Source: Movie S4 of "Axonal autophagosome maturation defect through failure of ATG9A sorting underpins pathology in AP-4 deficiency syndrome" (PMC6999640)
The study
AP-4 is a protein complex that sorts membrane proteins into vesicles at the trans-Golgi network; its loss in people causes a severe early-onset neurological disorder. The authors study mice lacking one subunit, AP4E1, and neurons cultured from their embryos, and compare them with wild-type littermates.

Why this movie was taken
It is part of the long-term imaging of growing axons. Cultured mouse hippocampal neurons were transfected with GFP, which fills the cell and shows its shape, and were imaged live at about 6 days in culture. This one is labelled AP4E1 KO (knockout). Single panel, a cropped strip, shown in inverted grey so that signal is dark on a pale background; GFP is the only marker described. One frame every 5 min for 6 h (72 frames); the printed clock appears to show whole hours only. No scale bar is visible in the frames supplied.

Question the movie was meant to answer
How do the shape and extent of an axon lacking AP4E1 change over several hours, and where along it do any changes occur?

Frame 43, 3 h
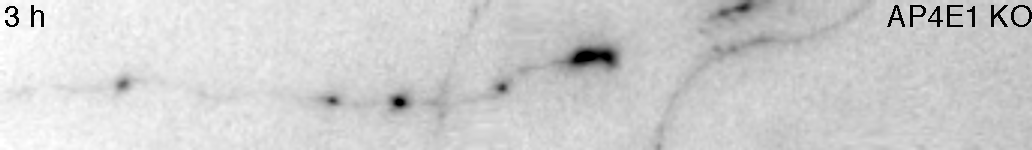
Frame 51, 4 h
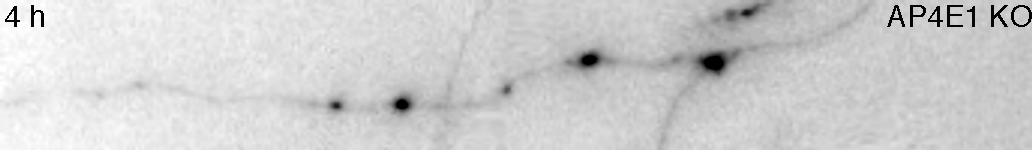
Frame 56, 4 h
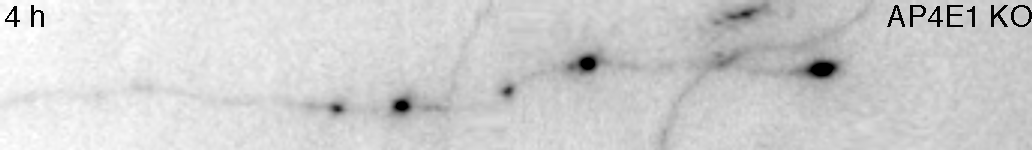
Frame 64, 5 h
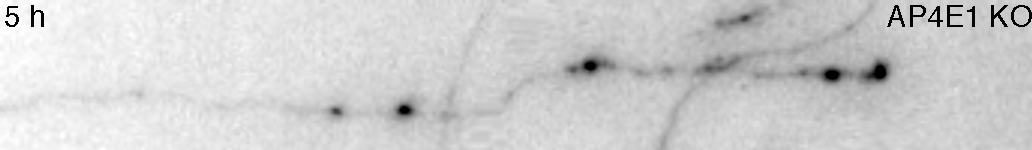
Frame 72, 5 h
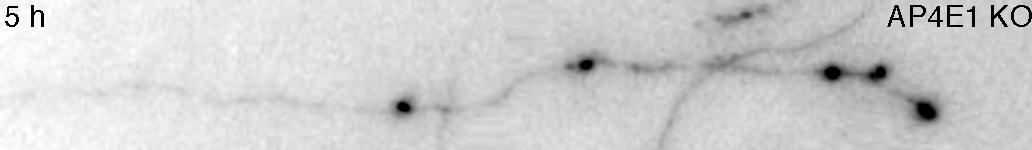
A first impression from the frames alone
A lasting varicosity is born ready-made when the cone divides and leaves its rear lobe behind. Frames: the cone stretches into two lobes at frame 43. By frames 45-47 the front lobe has moved on and the rear lobe stays put as the largest shaft swelling, still present at frame 72. Knowledge: axonal swellings are reported in AP4E1-knockout hippocampal neurons, and are usually explained by cargo accumulating in an existing shaft. Inference: some swellings may instead be abandoned growth-cone cytoplasm that is never cleared, so the defect could lie in resolving remnants rather than in slow filling. GFP cannot show whether organelles, ER or adhesion hold the rear lobe in place.

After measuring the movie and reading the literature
Knockout growth cone leaves swelling behind; paper shows it
The tip of one growing nerve fibre lacking AP-4 pinches in two and leaves its rear half behind as a swelling that stays for about two hours, but the authors already describe this and supply a close-up movie of this very event.

What cannot be tested comes first. This is one knockout axon filled with GFP, without markers or rescue, so why the remnant lasts is inference. No independent repeat exists among the movies: S7 and S8 are exact crops of this one, S5 and S6 exact crops of the single wild-type axon in S3.

What is seen is clear. The growth cone stretches at frame 43, is two-lobed at 44, and by 47 has become an advancing front lobe and a stationary rear lobe. The rear lobe stays at x=584-592 to the last frame. It was bright while still part of the cone, so it did not start by slow filling of smooth shaft.

Is this the rule in this axon? Of six lasting swellings born during the movie, three split off as bright lobes, one is a parked tip from which growth resumed, and two began as faint beads close behind the cone. None started far from it. One faint bead, at x about 400, more than tripled later, with the cone over 100 px ahead. Birth at the cone and later filling therefore both occur, and the reader's either-or is too sharp.

Other parts of the finding fail. The remnant fades by about 18% between frames 47-59 and 66-72 while two other swellings brighten, so whole-field bleaching or defocus is an unlikely cause. It is not the largest at the end. 'Never cleared' is not supported: an older swelling is lost, and the paper marks its disassembly.

The wild-type axon also forms small swellings behind its tip, but they are brief. Those tracked in S3 surround a pause and retraction and may have been reabsorbed by the tip, which weakens the contrast. One axon per genotype gives no rate.

The paper already reports the result. It says knockout swellings emerge from or near the advancing cone, stay put and last for hours, and that wild-type ones are smaller and brief. Fig. 6a arrows this swelling and Movie S8 is this split. Fig. 5 counts swellings in fixed cells and shows fewer with added ATG9A, without scoring birth. EM finds accumulated ER, and the authors propose reduced clearance through autophagosomes, close to the reader's 'resolving remnants'.

What remains is a six-swelling tally and one late-filling bead. The useful next step would be birth mode and lifetime scored blind in many axons with ER and autophagy markers. The finding is real, and it is the authors' own.

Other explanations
1. In-place filling of smooth shaft. Against for this swelling: already a bright lobe of the cone at f43-46. About 5% for its birth. For, elsewhere: it describes most growth of 1 of 6 swellings, x about 400.
2. The cone parks and a new tip emerges from it, rather than a cone dividing. The cone slowed at x=572-579, f40-42; x=880 is a clear parked tip. 5 min frames cannot separate the two for this event. About 40%, overlapping the main reading.
3. Adhesion or contact holds the lobe. No visible process lies at x=587, but unlabelled cells are invisible. About 15%; untested.
4. Ordinary varicosity or bouton formation. About 10%; untested.
5. Artefact. Drift about 6 px at most, no duplicate frames, under 2% for the split. Whole-field focus or bleaching is unlikely for the fading because two other swellings rise; local focus change remains possible.

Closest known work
Nearest: PMC6999640 (source; opened): same event, axon and conclusion. Left as new: only my small 3/1/2 birth-mode tally, the fading curve, and the late growth of one bead, all from one axon.
PMC5940238 (opened in passages): swellings in AP4E1-knockout hippocampal cultures and brain, membrane-packed by EM; in the passages read, no imaging of swelling birth.
PMC7837115 (opening only): ATG5 loss makes tubular ER accumulate in axons; does not address cones.
PMC9638127 (opened in passages): serotonergic axons leave adhesion sites near the cone that can be mistaken for varicosities; different cell and no AP-4.
PMC8248161 and PMC3549987 (openings only): growth-cone live imaging; not this event.

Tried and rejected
S7 and S8 as knockout repeats, and S5 and S6 as extra wild-type axons: rejected, exact crops. 'Largest through frame 72': rejected. 'Never cleared': not supported; this lobe fades, and an older swelling at x about 330 is last tracked at f65-66, with a blue disassembly arrow in Fig. 6a. Whole-field bleaching or focus as the cause of fading: not supported. Drift or duplicate frames as the cause of the split: rejected. All births as splits: rejected, 3 of 6. Keyword searches gave no closer match than the source; the search is limited.

